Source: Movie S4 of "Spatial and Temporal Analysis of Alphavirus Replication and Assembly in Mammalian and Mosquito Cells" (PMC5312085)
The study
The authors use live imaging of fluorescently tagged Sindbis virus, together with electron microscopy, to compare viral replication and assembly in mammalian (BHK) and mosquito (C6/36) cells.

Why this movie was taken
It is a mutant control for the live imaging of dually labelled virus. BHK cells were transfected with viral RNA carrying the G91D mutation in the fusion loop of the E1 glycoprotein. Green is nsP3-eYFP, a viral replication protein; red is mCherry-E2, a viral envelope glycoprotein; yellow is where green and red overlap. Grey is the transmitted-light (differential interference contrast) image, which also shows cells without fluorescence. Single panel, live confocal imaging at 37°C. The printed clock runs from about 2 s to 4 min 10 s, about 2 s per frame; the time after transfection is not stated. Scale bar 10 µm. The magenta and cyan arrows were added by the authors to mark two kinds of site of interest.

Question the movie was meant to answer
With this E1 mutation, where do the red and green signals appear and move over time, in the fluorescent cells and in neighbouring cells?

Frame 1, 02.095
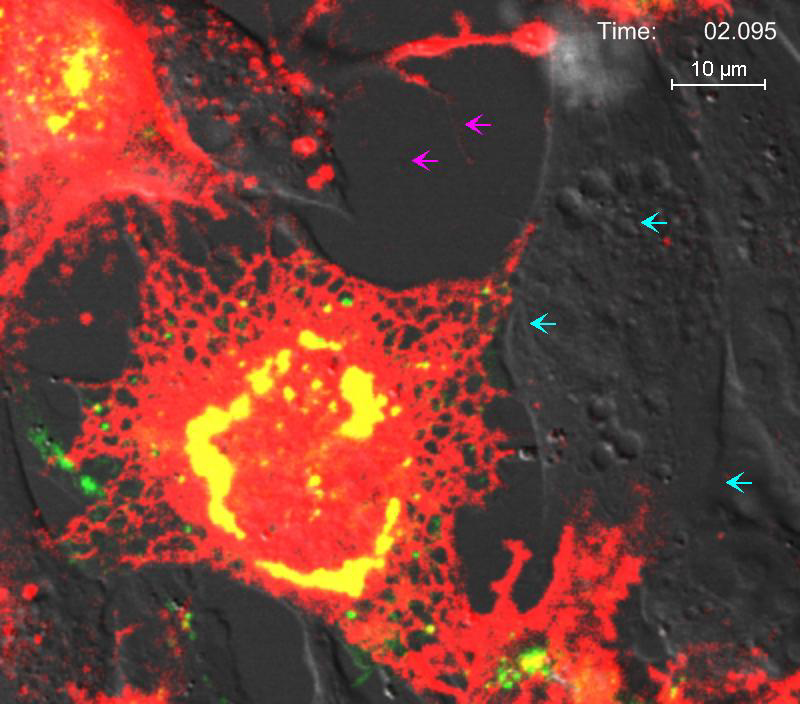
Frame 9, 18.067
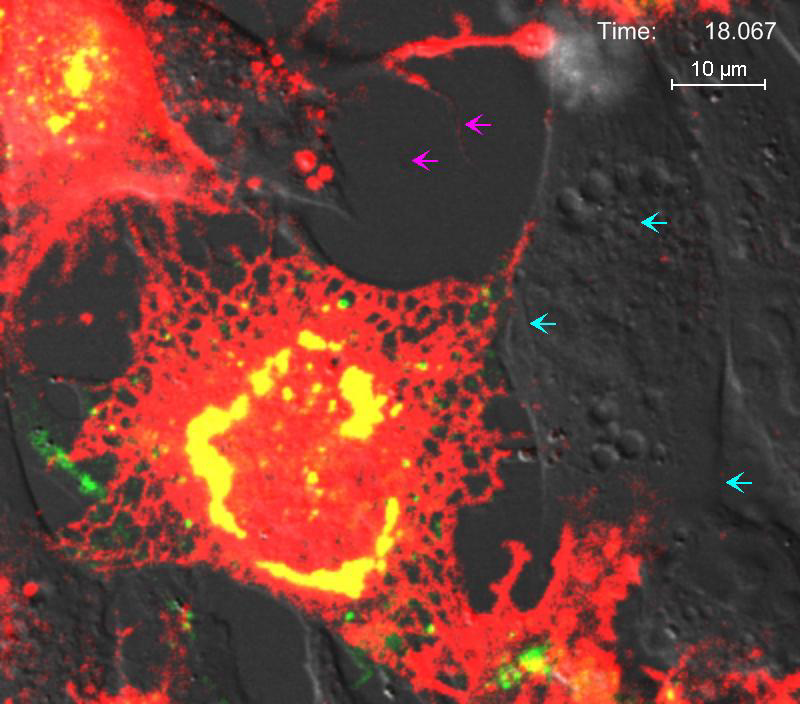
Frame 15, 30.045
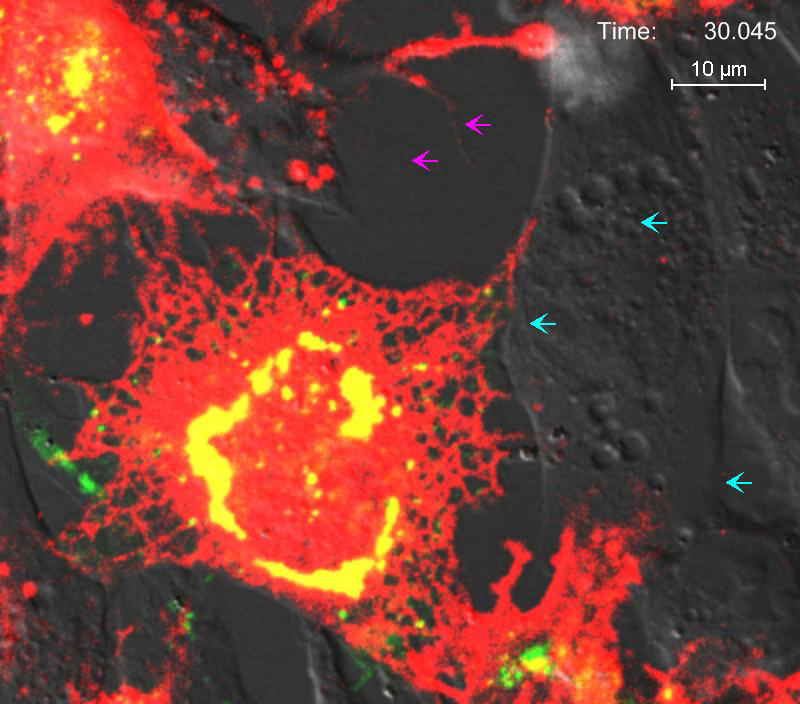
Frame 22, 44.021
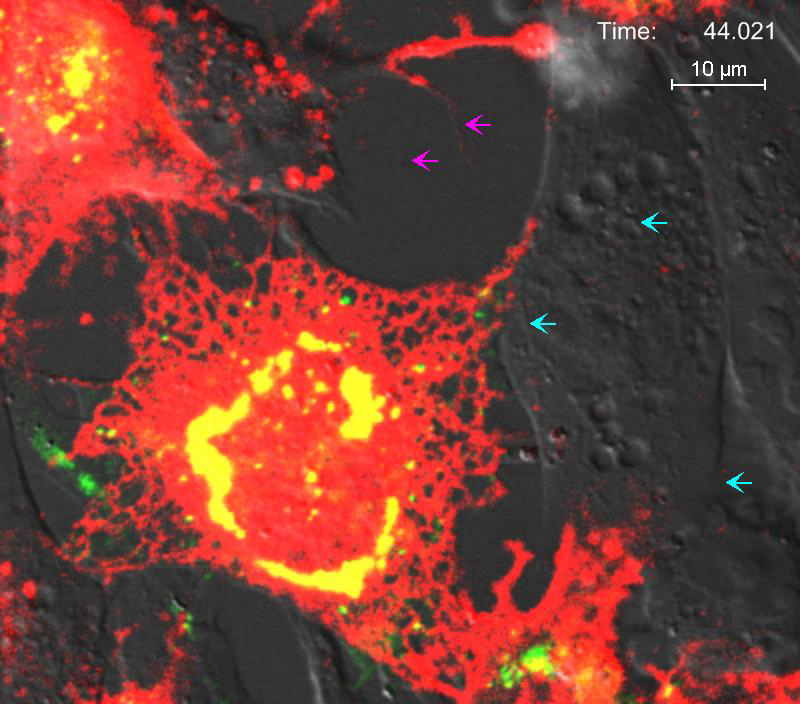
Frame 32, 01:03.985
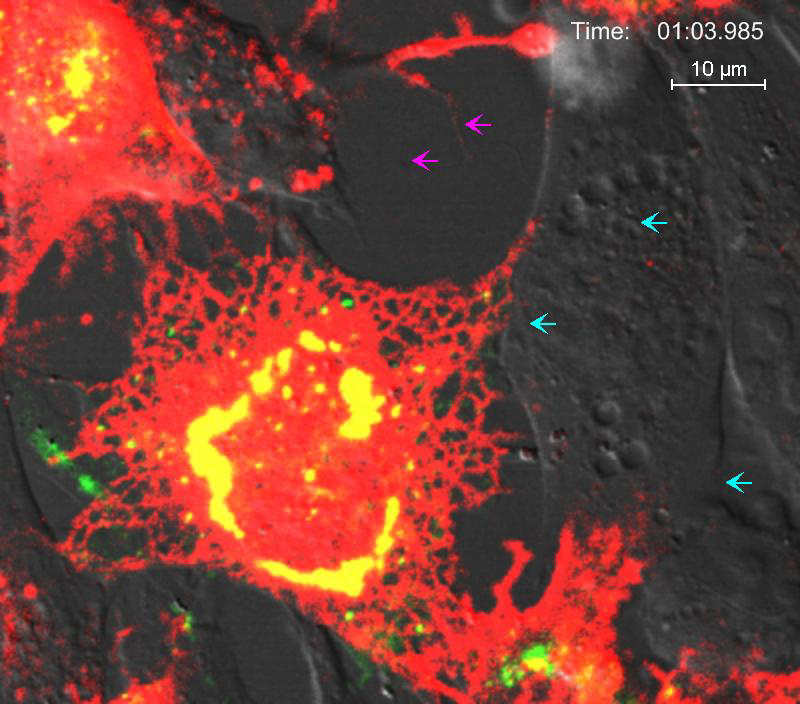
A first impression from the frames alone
E2-poor nsP3 patch seems to reorganise into a straight, elongated bar within four minutes. Early frames show an irregular, hazy nsP3 patch plus a separate compact spot. From about frame 71, and clearly by frames 100-121, nsP3 forms a nearly continuous straight band, roughly 8-9 µm long as estimated from the scale bar, running obliquely near the cell border with almost no E2. My notes recorded the low E2 but not this change of form. It stands out because the large perinuclear arcs in the same field keep their shape throughout. Possible causes are nsP3 assembling along a cytoskeletal or membrane guide, two clusters joining, soluble nsP3 squeezed into a narrow cytoplasmic strip at the cell edge, or a thin process tilting into the optical plane. Purified or overexpressed alphavirus nsP3 is reported to form elongated or tubular assemblies, so self-organisation is plausible but not shown here.

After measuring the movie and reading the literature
Viral protein strip was elongated all along
In one infected cell, a strip of Sindbis virus replication protein said to straighten from a hazy patch into a bar is already a bar in the first frame; its faint upper half widens mid-movie, then narrows back and brightens, which gives the impression of straightening.

What cannot be tested comes first: this is one strip in one cell (n = 1), in a single optical plane of a display merge, with no cytoskeletal or membrane label. Cause is therefore open; only shape can be judged.

In this control movie of BHK cells carrying a fusion-defective Sindbis genome, the replication protein nsP3 (green) forms an oblique, mostly E2-free strip in a peripheral lobe. The first reader saw a hazy patch and a spot become a straight bar and suggested self-organisation.

The strip is real, but it is a bar from frame 1. First and last 20 frames give lengths of 10.78 and 10.75 µm and aspect ratios of 6.07 and 6.08; artificially rescaled copies show that a 10% stretch would register. Straightness is unchanged (0.169 vs 0.166 µm) and the gap between the two pieces persists.

Some results go the other way. The dim upper piece widens mid-movie and then narrows: aspect ratio 3.11, 2.47, 3.25. From mid-movie to the end this is a rise of 23-38% at every threshold tried, which fits the reader's impression from frame 71, but the net rise from frame 1 is 1-9%. At the lowest threshold the strip's extent grows by 10%, or 6% when scaled for brightness; higher thresholds show -2% to +1%. The upper piece brightens by 25%, the lower by 3%, and the pieces approach by 0.6 µm. Refractile vesicles shift beside the upper end, and a crossing E2 tubule withdraws, cutting red overlap from 6.7% to 1.0%. Local focus change and real redistribution explain this equally well. Drift is negligible, and nearby diffuse green falls by 9%.

None of three other movies opened shows a patch becoming a bar. The non-budding mutant holds one long nsP3 body that keeps its shape. In the parental-virus movie the largest nsP3 sheet breaks up, though total area halves too, so focus or bleaching may contribute.

The source paper shows the strip in Fig. 7D without comment, and its z-stack rendering in Fig. 7H shows other E2-poor rows of nsP3 granules along cell flanks. The nearest paper opened, PMC5515888, reports chikungunya nsP3 rods that later give way to granules; a review describes nsP3 tubes, but nothing connects these with this strip.

I conclude, at about 85%, that a pre-existing two-piece deposit underwent a small, largely reversible local change. Its identity and what confines it are inference. The finding as stated does not warrant follow-up.

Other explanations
Tests needed and not available: z-stack, raw channels, photobleaching, cytoskeletal label.
1. Focus or z-tilt produces the upper-piece change: about 45% for that component. For: upper changes while lower hardly does; shape returns to its start. Against: no obvious DIC change. Untested.
2. Real local redistribution of nsP3, including displacement by moving vesicles: about 45% for that component. For: vesicles and lower piece move; adjacent diffuse green dims 9%. Against: transfer not traced; display values only.
3. Progressive self-assembly into a longer, straighter bar: about 5%. For: faint-tail extension, mid-to-end narrowing. Against: net whole-strip shape and straightness unchanged.
4. Fusion of two clusters: about 3%. For: 0.6 µm approach. Against: gap remains.
5. Edge of a neighbouring cell filled with diffuse nsP3: about 10% as the identity of the strip. For: a DIC border is near. Against: granular, bright cores, surrounding cytoplasm far dimmer.

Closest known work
Nearest, opened: PMC5515888. Chikungunya SNAP-nsP3 forms granules and rod-like structures, some near lipid droplets; hourly live imaging shows cells with rods later holding only large granules. Same: elongated nsP3 bodies, vesicle proximity. Differs: virus, tag, cell; direction is rod to granule.
Opened: PMC6069192, stable chikungunya nsP3 granules with static interiors by FRAP; rods noted in several cell types. Differs: replicon system; its stable cells form no rods.
Opened: PMC13285845, review; nsP3 oligomerises into tubes, longer in granules than in replication complexes. Its primary source, PMC11405681, was not available. No link to an optical strip about 1.8 µm wide is shown.
Left as new: nothing firm; only a transient 4-minute widening and narrowing of one deposit, cause unknown.

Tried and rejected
Whole-strip shape at three absolute and, with the upper piece, six absolute or brightness-scaled thresholds; straightness and gap on a straightened kymograph; synthetic stretch controls; drift and repeated frames; gain from arcs and diffuse lobe. Dropped: automated angle of the DIC line (unreliable); neighbouring-puncta window as focus control (puncta move through it); my earlier claim that S1 clearly shows streak-to-granule conversion, since aspect ratio there hardly changes and total area halves.

